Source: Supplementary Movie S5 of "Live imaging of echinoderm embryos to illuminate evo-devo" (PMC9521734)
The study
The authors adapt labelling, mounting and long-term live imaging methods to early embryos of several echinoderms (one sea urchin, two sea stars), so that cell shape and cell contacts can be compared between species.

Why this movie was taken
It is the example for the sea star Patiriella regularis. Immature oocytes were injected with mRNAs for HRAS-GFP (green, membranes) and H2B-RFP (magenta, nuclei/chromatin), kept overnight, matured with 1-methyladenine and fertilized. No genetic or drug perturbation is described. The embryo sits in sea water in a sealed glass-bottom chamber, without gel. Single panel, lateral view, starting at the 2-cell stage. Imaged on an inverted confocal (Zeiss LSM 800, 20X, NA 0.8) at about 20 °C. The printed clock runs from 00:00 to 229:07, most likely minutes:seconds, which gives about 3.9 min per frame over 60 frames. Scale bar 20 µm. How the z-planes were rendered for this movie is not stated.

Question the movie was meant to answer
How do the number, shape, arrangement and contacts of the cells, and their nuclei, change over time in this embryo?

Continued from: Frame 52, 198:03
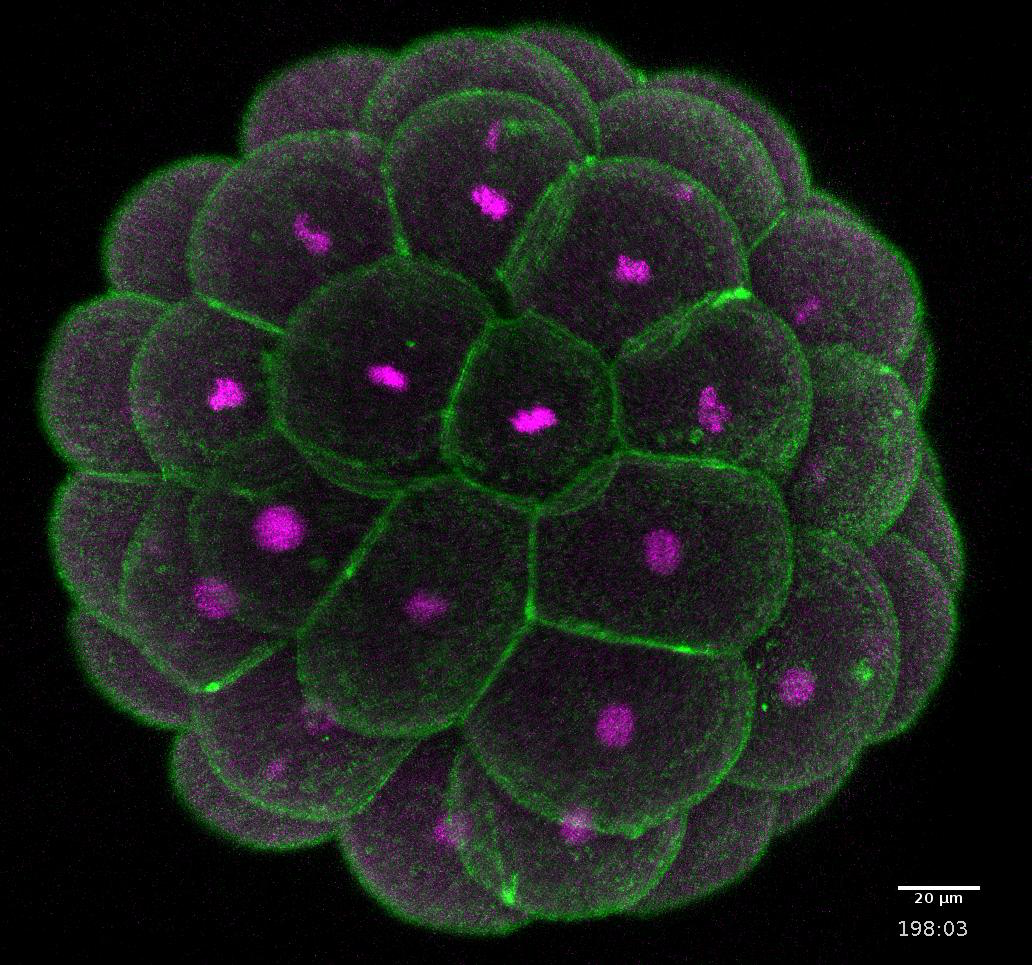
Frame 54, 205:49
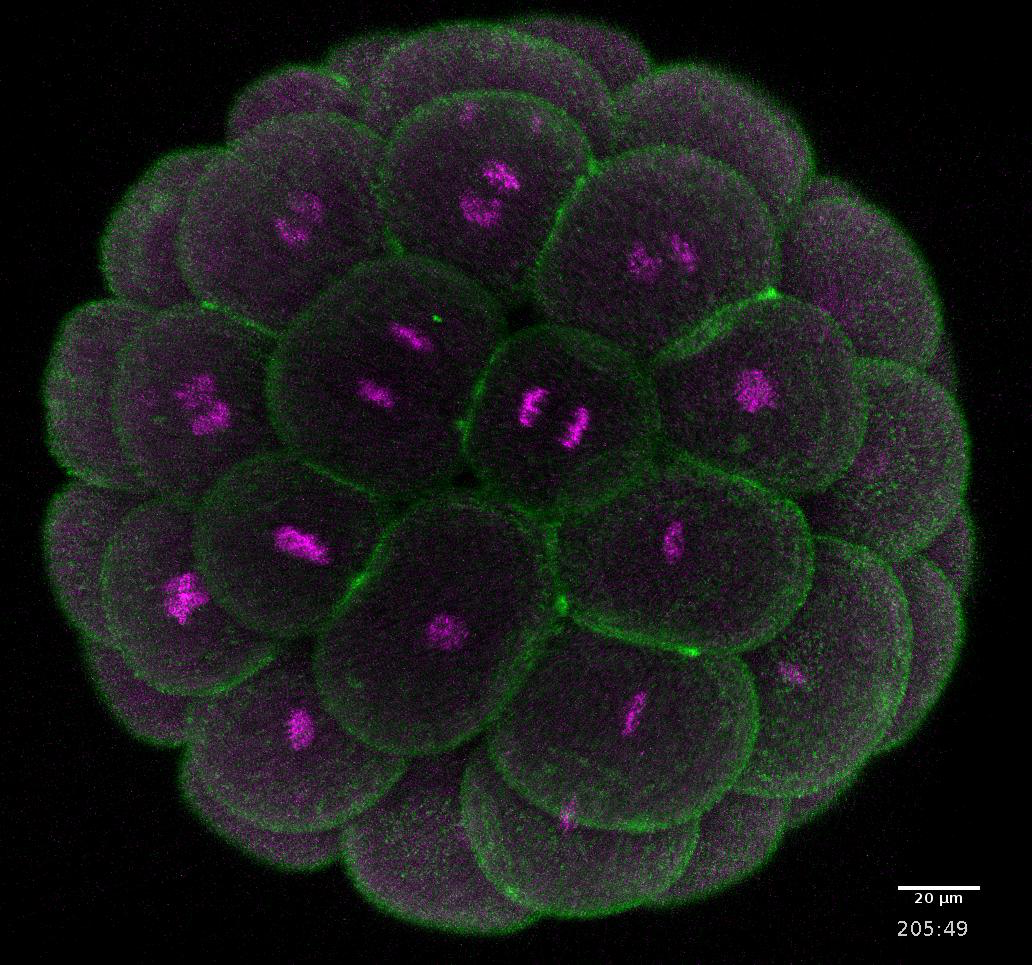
The embryo moves from metaphase into anaphase of seventh cleavage, in a wave running from the upper cells to the lower ones. Chromatin forms thin plates in the central cell and its left neighbour by 201:56, and by 205:49 each has split into two parallel H2B-RFP masses, probably after APC/C activation let separase cut cohesin. Most upper cells also show paired masses. The lower cells lose their round nuclei by 201:56 and reach plates or clumps without separating. No facing cell has furrowed yet, but at 205:49 a cell on the upper left rim already appears split by an HRAS-GFP-lined notch.

The central cell's plate turns roughly 50° within the embryo surface before and during separation, while its left neighbour's turns only about 10°. Astral microtubules pulled by cortical dynein probably rotate this spindle. The right neighbour's rosette may be a plate seen end-on.

Rounding spreads to the lower cells, and gaps open at two corners of the central cell, supporting yielding contacts. Thin plates, anaphase and this first furrow all come about 39 minutes after their counterparts in the previous round, supporting a slightly longer cycle, though one frame interval is the sampling limit.

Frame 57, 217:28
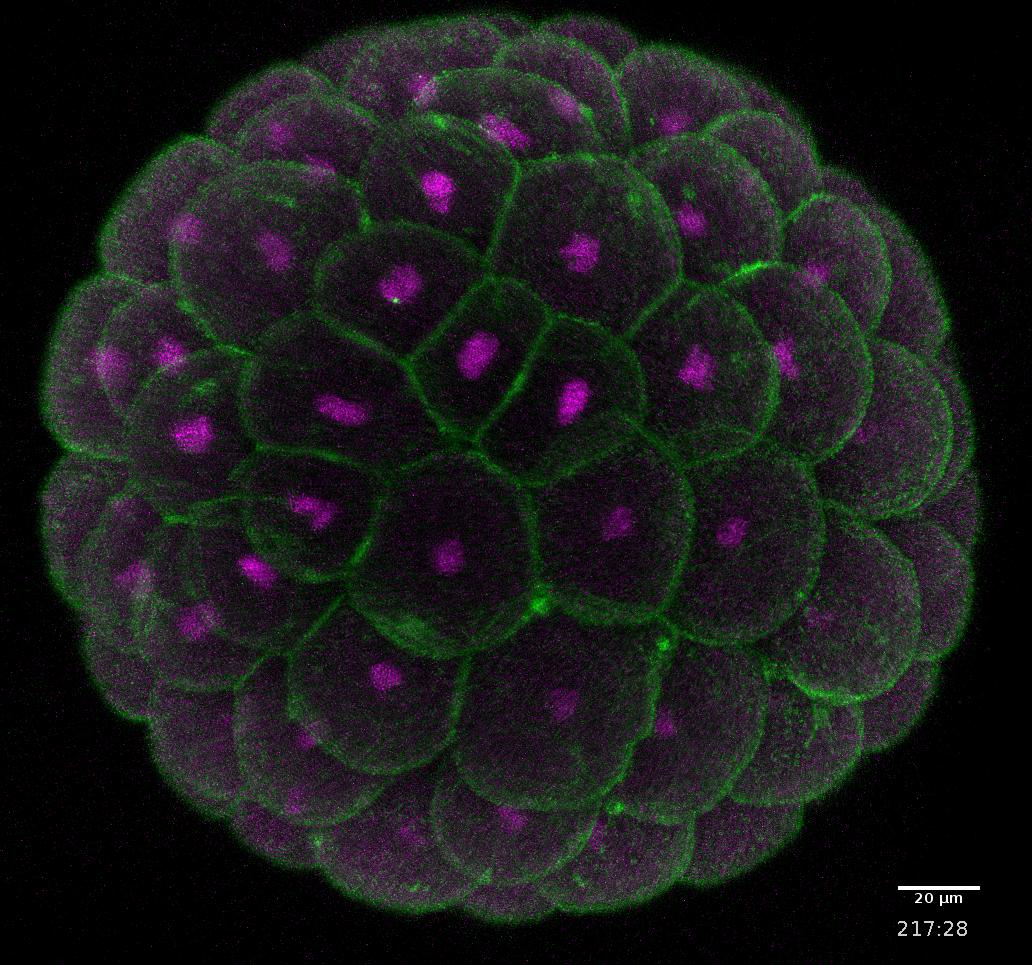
The embryo completes seventh cleavage across the visible face, from sixty-four cells toward a probable 128, with roughly sixty now in view. By 209:42 the central cell and its left neighbour have divided between their separated chromatin masses, while lower cells are still in anaphase; most of those divide by 213:35. The right neighbour's chromatin separates along the surface, so its rosette was more likely prometaphase, or a plate that then turned, than a stably end-on one.

Dark gaps between the rounded central daughters at 209:42 close by 213:35. By 217:28 these cells are polygonal, with straight shared boundaries. Contact is thus probably restored as mitotic tension falls, though crowding could help. Jagged HRAS-GFP folds at the later furrows also smooth out.

Compact H2B-RFP bars broaden into irregular nuclei, probably as envelopes re-form and chromatin decondenses. One HRAS-GFP spot in the left neighbour, present before furrowing, stays beside one daughter's chromatin throughout. A matching speck appears near the chromatin of the same lineage in most frames back to fifth cleavage, so it is not this division's midbody. It may be a vesicle or inclusion held near the centrosome.

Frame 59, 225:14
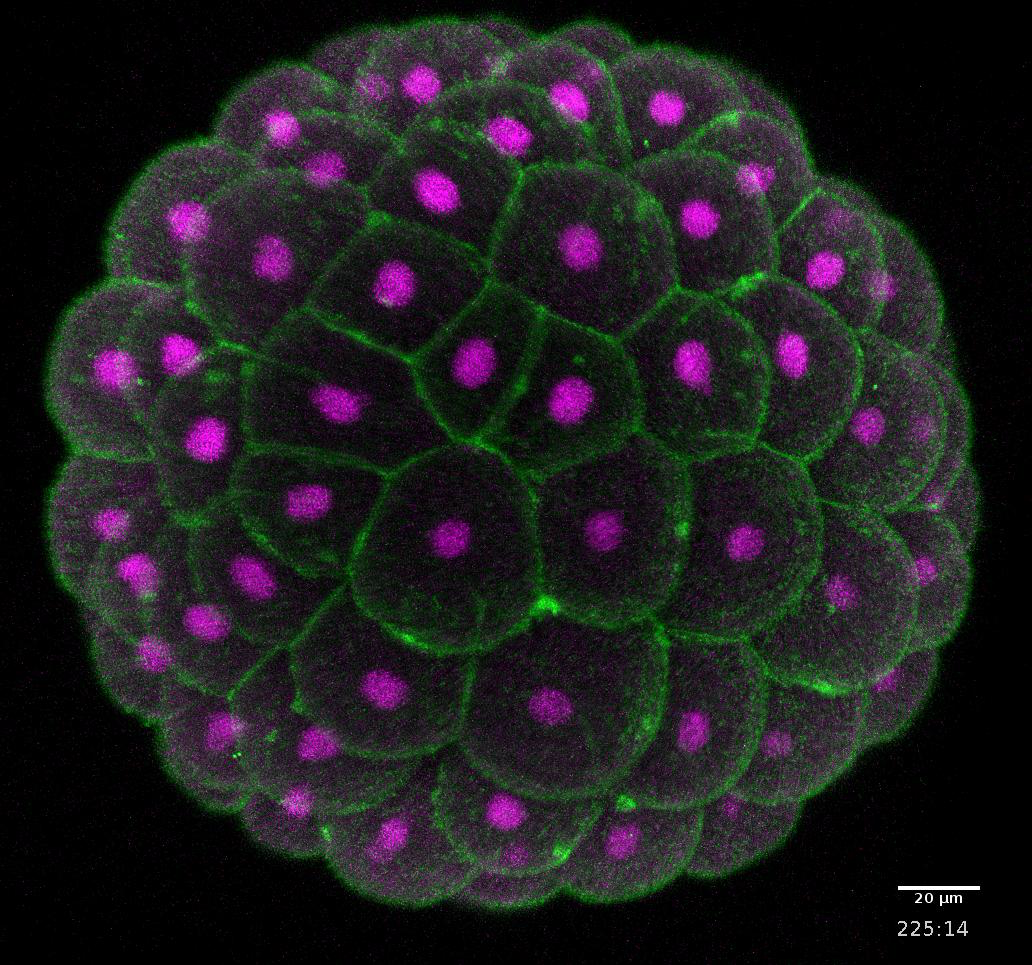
The embryo passes through interphase after seventh cleavage, rebuilding its nuclei while about sixty cells stay in view and none furrows. At 217:28 H2B-RFP still marks ragged or bar-shaped chromatin. By 221:21 most upper cells hold plumper masses, and by 225:14 these are larger, brighter and mostly smooth ovals. The lobed mass left of centre fills in, possibly as separately enclosed chromosome groups (karyomeres, described in sea urchins) fuse, though that is unresolved here. The lower nuclei round up later and stay dimmer, fitting their lag, although depth may add to this.

Two probable lower sister pairs move their nuclei apart toward their cell centres, as after sixth cleavage, supporting astral centring.

The cell left of the central pair's upper neighbours changes from domed to nearly four-sided, with straight HRAS-GFP boundaries. Contact thus returns for a second interphase, making cycle-dependent cortical relaxation more likely, though outer edges remain domed. The HRAS-GFP spot by one nucleus stays at the nuclear edge; it is dimmer at 225:14, as it has been briefly before, so a change in depth is likelier than loss.

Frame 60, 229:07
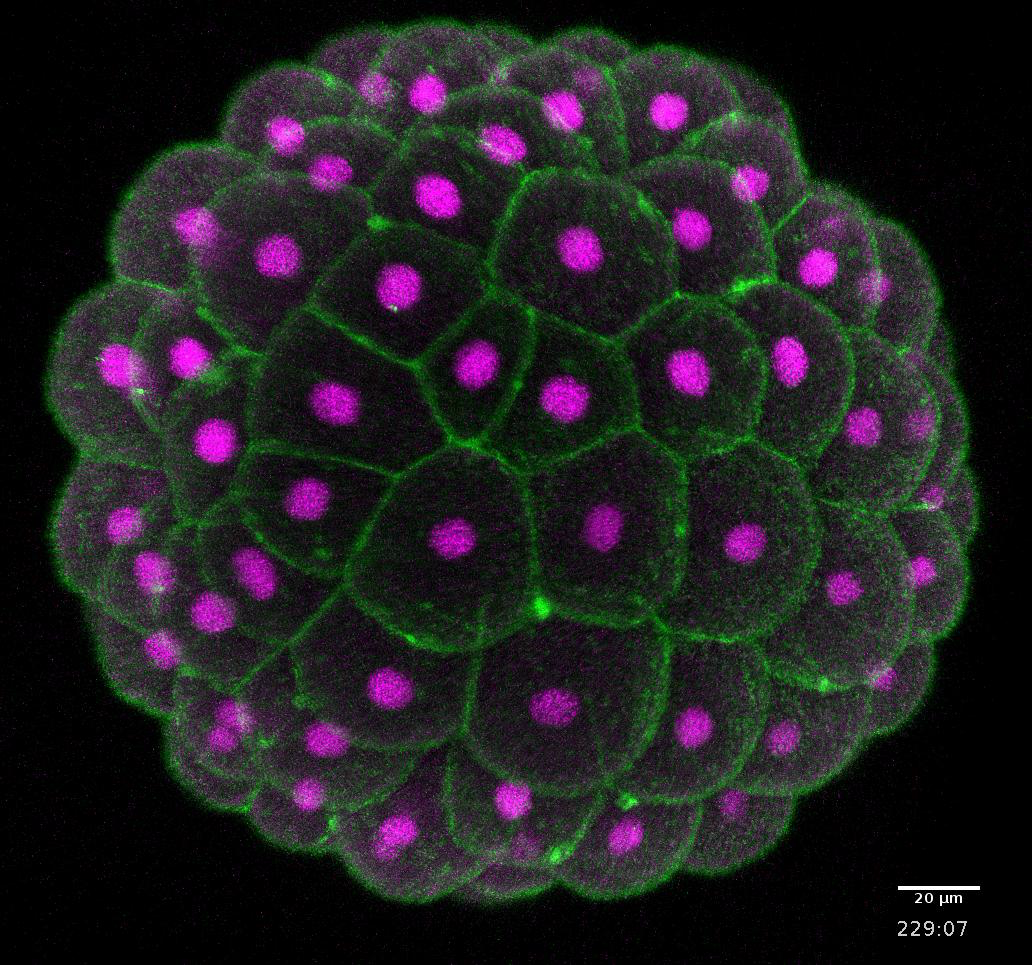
The embryo stays in interphase after seventh cleavage, with about sixty cells in view, no furrow and no nuclear breakdown. Nuclei of the upper cells become rounder, fuller and brighter with H2B-RFP. In the cell right of the central pair, the nucleus nearly absorbs the small tail it had at 225:14, probably as its envelope expands and the last lagging chromatin lobe merges. Import of histone during DNA replication would account for the growth. Lower nuclei are still dimmer. Breakdown was last seen at 198:03, so a 35–39 minute cycle would put the next just after the movie ends. The HRAS-GFP spot at one nucleus's edge is bright again, confirming that it outlasts this division.

The central sisters' boundary changes from a broad HRAS-GFP band to a thin line, so their shared wall has probably become more upright as the cells fit side by side. Neighbouring boundaries stay straight, supporting recovery of contact in interphase. Outer edges are still domed, however, so the embryo ends as a cohesive but incompletely compacted cell layer, and this surface view cannot show whether it encloses a cavity.

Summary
The sea star embryo divides stored egg cytoplasm into smaller cells with little visible change in overall size, alternating nuclear growth with near-synchronous mitosis. Two rounded blastomeres first furrow at 27:11 and become four by about 35–50 minutes. First furrows follow at about 62, 97, 132, 167 and 206 minutes: 35 minutes apart until the last interval, of about 39. H2B-RFP gives only very faint, brief spots at the two- and four-cell stages (00:00–03:53 and about 39–43 minutes) and clear nuclei from 69:54. Later they fill in interphase and give way to compact chromosomes (198:03), which separate in anaphase before furrows cut between them. Contractile rings and actin were not labelled, so their action is inferred from furrows and transient HRAS-GFP folds. From fifth cleavage, most visible divisions place daughters along the surface, spreading a cell layer. Cells round in mitosis and flatten against neighbours in interphase, probably as cortical tension rises and falls. A gap at 124:16 has closed by 174:45, and smaller gaps reopen briefly around 198–210 minutes. At 229:07 the embryo is in interphase, as a more continuous layer with domed outer edges.

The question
The movie answers partly. Visible cells rise from two (00:00) through four (50:29), about twelve (124:16) and about thirty (198:03) to about sixty (229:07). The totals of 16, 64 and 128 assume that hidden cells divided too. The frames clearly show smooth, rounded cells becoming smaller and more polygonal, and deep notches and a central gap giving way to straight boundaries and shared corners. They also show nuclei cycling between round masses and mitotic chromatin (124:16, 198:03, 229:07), but nuclear behaviour in the first cycles is almost unreadable. Contact area, adhesion strength, far-side arrangement and any internal cavity remain unresolved. In another sea star, openings in the layer close only by the 256- to 512-cell stage (PMC11112164), so this embryo is probably not yet sealed.

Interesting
1. The upper cells lead mitosis from fourth to seventh cleavage, by about four minutes or slightly more. This could reflect a maternal gradient or differences in cell size or cytoplasm. I am fairly sure of the order on this face, but not of the cause or embryonic axis. Whole-embryo imaging with polar bodies marked, plus a CDK1 sensor, would test it.

2. Contacts flatten in interphase, partly yield at 198:03 and recover by 217:28. HRAS-GFP over the whole embryo also rises by roughly 10–25% before every cleavage, about 8–12 minutes ahead of the first furrow, and then falls, while the H2B-RFP haze changes by only a few per cent. Cell-cycle control of the cortex could do both, through rising tension and a folded or reporter-rich surface, letting weakly adhesive cells assemble gradually. I am confident of the timing in the later cycles, less so in the first two, and unsure of the mechanism, since crowding or optics could contribute. Laser ablation of cortices, mild myosin inhibition and cadherin imaging would help.

3. The central cell looks smaller than most neighbours at 198:03, then its plate turns about 50° before it divides; its daughters remain small at 229:07. Neighbour contacts or cell shape may steer its spindle. Unequal blastomeres are normal in this species, and at 16 cells the smallest are mostly vegetal (PMC9380389), but the pole in view is not marked here. The turn is clear in projection, but its cause, and the true size difference, are uncertain. Volumetric imaging, tubulin labelling and dynein inhibition would test this.

